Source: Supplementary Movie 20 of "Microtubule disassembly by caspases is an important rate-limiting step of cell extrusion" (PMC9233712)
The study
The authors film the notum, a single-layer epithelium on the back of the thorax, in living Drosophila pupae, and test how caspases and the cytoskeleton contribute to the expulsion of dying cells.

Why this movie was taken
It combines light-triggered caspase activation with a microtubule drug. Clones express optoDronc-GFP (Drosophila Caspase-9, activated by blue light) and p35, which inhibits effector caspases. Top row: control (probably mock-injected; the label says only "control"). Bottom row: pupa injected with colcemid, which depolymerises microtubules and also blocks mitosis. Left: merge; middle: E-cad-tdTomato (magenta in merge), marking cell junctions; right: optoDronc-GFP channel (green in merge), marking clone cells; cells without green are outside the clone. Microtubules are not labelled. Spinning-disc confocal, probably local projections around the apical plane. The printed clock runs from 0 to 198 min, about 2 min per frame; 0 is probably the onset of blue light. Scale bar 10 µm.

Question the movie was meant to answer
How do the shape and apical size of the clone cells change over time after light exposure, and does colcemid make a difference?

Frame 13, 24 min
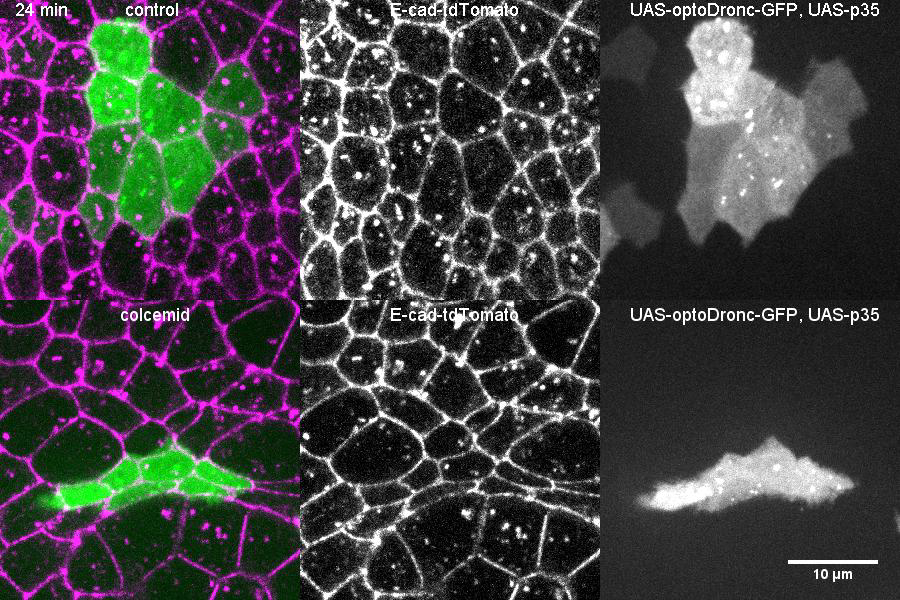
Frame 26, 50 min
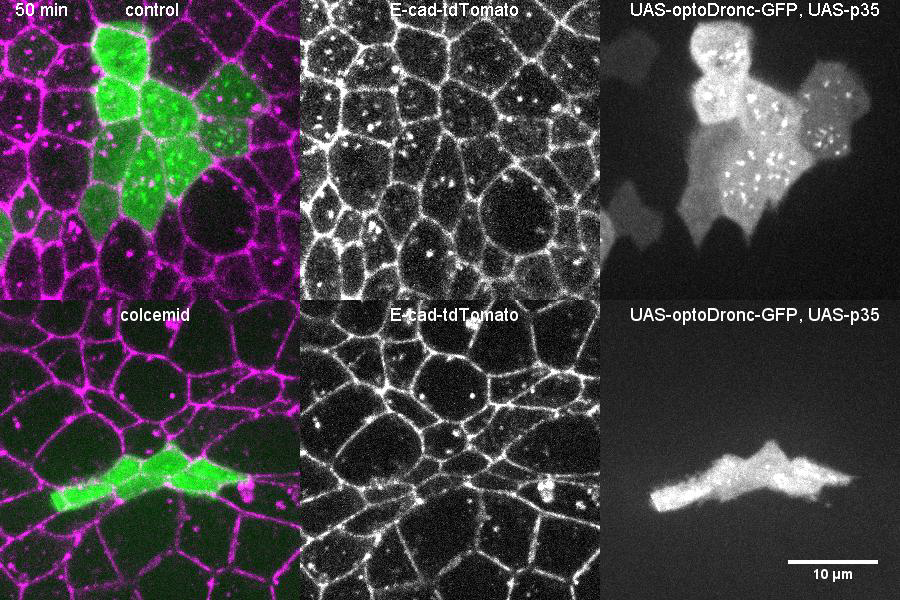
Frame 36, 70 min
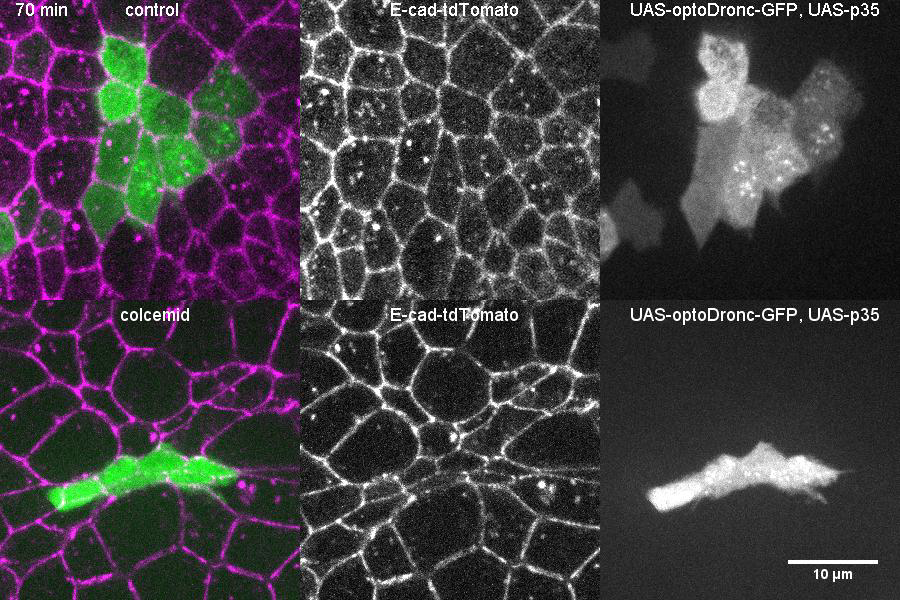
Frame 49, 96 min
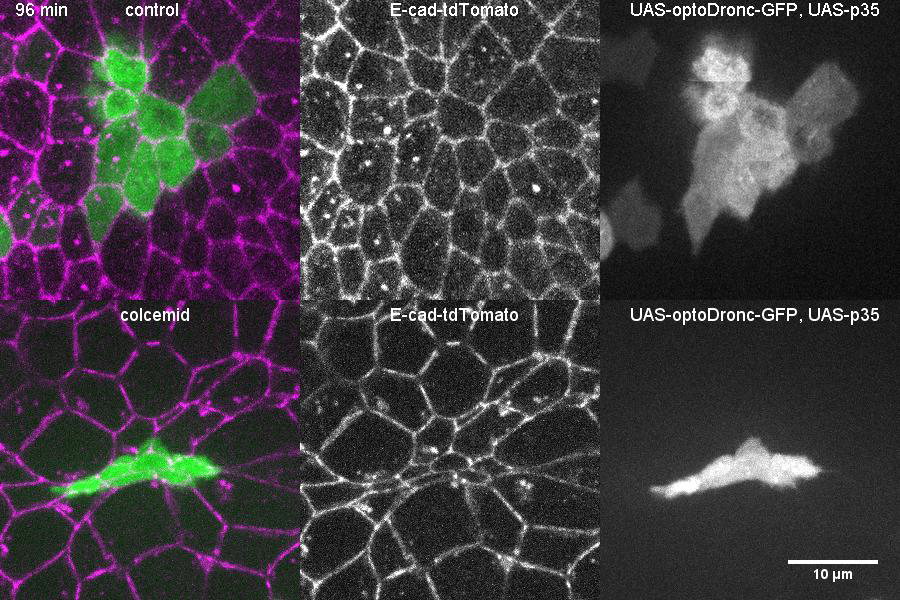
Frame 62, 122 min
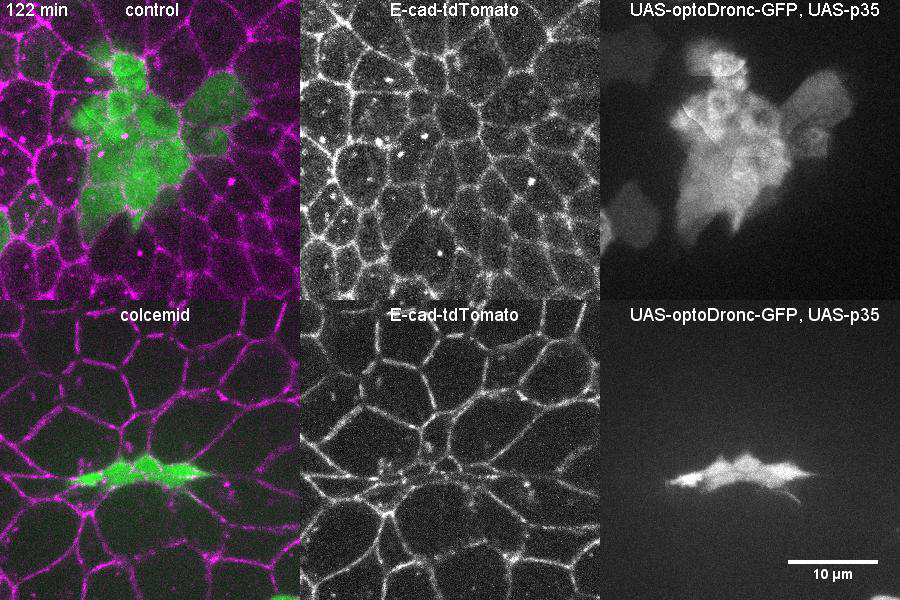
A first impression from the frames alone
Unlabelled colcemid cells also seem to shrink, narrow or disappear, so constriction may not be confined to the clone. Seen: at 16-50 min one small round cell and several slit-shaped unlabelled cells lie against the top of the clone. The slits become hard to find by about 90 min. The round cell dwindles, and from about 122 min a narrow cell with two nearly parallel sides points at the clone. Fine parallel junctions at the clone's end also merge toward a single line. Meanwhile, large unlabelled cells grow and the field appears to hold fewer, larger apices at the end. Inference: a sheet that cannot divide may coarsen, with large cells gaining surface and small ones losing it, whether by microtubule loss, compression by arrested cells or traction from the clone. If small cells without optoDronc are lost too, the clone's collapse is only partly caspase-driven. The earlier notes treated neighbours mainly as enlarging.

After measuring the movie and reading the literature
Unlabelled neighbours also shrink, but most recover
In one fly pupa given a microtubule drug, five of fifteen tracked ordinary cells near a caspase-activated clone shrank to about half to three-quarters of their size and then grew back, one closed up, and one narrowed without recovering, while all four clone cells that could be followed kept shrinking.

The first reader suspected that in colcemid unlabelled cells also shrink and disappear, so that constriction is not confined to the clone. I tracked 15 unlabelled cells and 4 clone cells in that row, in one animal.

The observation is partly right. One of 15 cells (E) closes to a line by roughly 100-130 min, without green signal above other unlabelled cells. Another, R, falls from 24 to about 15 µm² and stays narrow, though present almost to the end. Five of 15 dip to 0.48-0.72 of their starting area but grow back. The clearest, slit B, halves and then reaches about 1.5 times its starting size. The threads at the clone's end are not seen to be lost, some missing junctions only fade, and final size does not follow starting size.

The four tracked clone cells behave differently over time. Near one hour they overlap with the dipping cells (0.41-0.81 vs 0.53-0.73). By 130 min they are at 0.20-0.31, while the five unlabelled cells are at 0.95-1.56. Sustained shrinkage was thus seen in 4 of 4 clone cells and clearly in 2 of 15 unlabelled ones.

The cause is not settled. I expected cells swollen in arrested mitosis to squeeze the cells they touch. A control cell does swell, divide and transiently shrink two neighbours, and the paper says colcemid neighbours enlarge through failed mitosis. But the contact test failed: touching cells tend to change together, not oppositely, and touching a swelling cell is as common among non-dipping cells. Nor do puncta mark mitotic entry in the regrowing cells, falling in only 2 of 5. What survives is weaker: in the first 50 min summed unlabelled area is constant while four cells gain 75 µm² and the five dippers lose 59. Patch-level crowding fits, and so do unstable areas without microtubules.

The paper already covers the main points. Fig. 6g shows wild-type extrusion about doubled by colcemid, Methods explain the enlarged neighbours, and the Discussion proposes larger area fluctuations. Figs 4 and 6 and Supplementary Figs 5 and 6 show no neighbour areas for this experiment. An unlabelled baseline beside Fig. 6l would be a useful control; this single movie does not overturn the paper's conclusion.

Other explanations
(a) Microtubule loss makes unlabelled cell areas unstable, as the paper's Discussion proposes. For: larger swings in colcemid, E's loss, neighbours shrinking together. Against: 5 of 7 clear shrinkers recover in the drug. About 0.25.
(b) Regional tissue flow or stretch, or traction from the clone. For: patches move together; R touches the clone, elongates towards it and narrows. Against, for traction: none of the five dippers touches the clone, while touching cells A, F and e grow. About 0.2 overall; likely for R.
(c) Size-driven coarsening. Against: no size dependence and rebounds. About 0.05.
(d) Focus and projection. For: loss of focus over the clone after about frame 66, e/f fading. Against: B's regrowth and E's closure are in sharp frames. About 0.05 for the dips; real for part of 'fewer apices'.
(e) E has undetected optoDronc. Its GFP is 44-48, against 35-55 in other unlabelled cells and about 200-250 in clone cells. Unlikely.

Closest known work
PMC9233712 (opened; source paper, nearest): same tissue, drug and movie. Already reports extra wild-type extrusion in colcemid, enlargement by failed mitosis, and proposes larger area fluctuations. Left over here: single-cell tracks showing 5 of 15 unlabelled cells dipping and regrowing in one animal.
PMC7423972 (opened; review): mitotic cells that deform interphase neighbours are commonly observed in vivo. Differs: a review; I saw nothing on regrowth after arrest in the passages read.
PMC4696517 (search abstract only): rounding MDCK cells push against confinement; culture, not fly.
PMC7132200 (abstract only): Drosophila epithelial cells lower E-cadherin as they round for mitosis; not about neighbours.

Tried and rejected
- Squeezing by direct contact: contact correlation has the wrong sign (+0.24) and swelling contacts do not discriminate (4 of 5 vs 5 of 6). In control, contact vs non-contact also shows nothing (-0.21 vs 0.12, p=0.56, n=15).
- Rebound by the cells' own mitotic entry: puncta fall in 2 of 5 only.
- Size-dependent coarsening.
- Slits vanishing: B, I, J, K, L regrow. Threads vanishing: not seen.
- E's label leaks after frame 51, so its late value in a check (2.1) is invalid; its closure rests on checks.
- Movies 14 and 19 as replicates.
- Comparing clone shrinkage between the rows: one clone each, and control p1 and p2 also fall to 0.42 and 0.29.

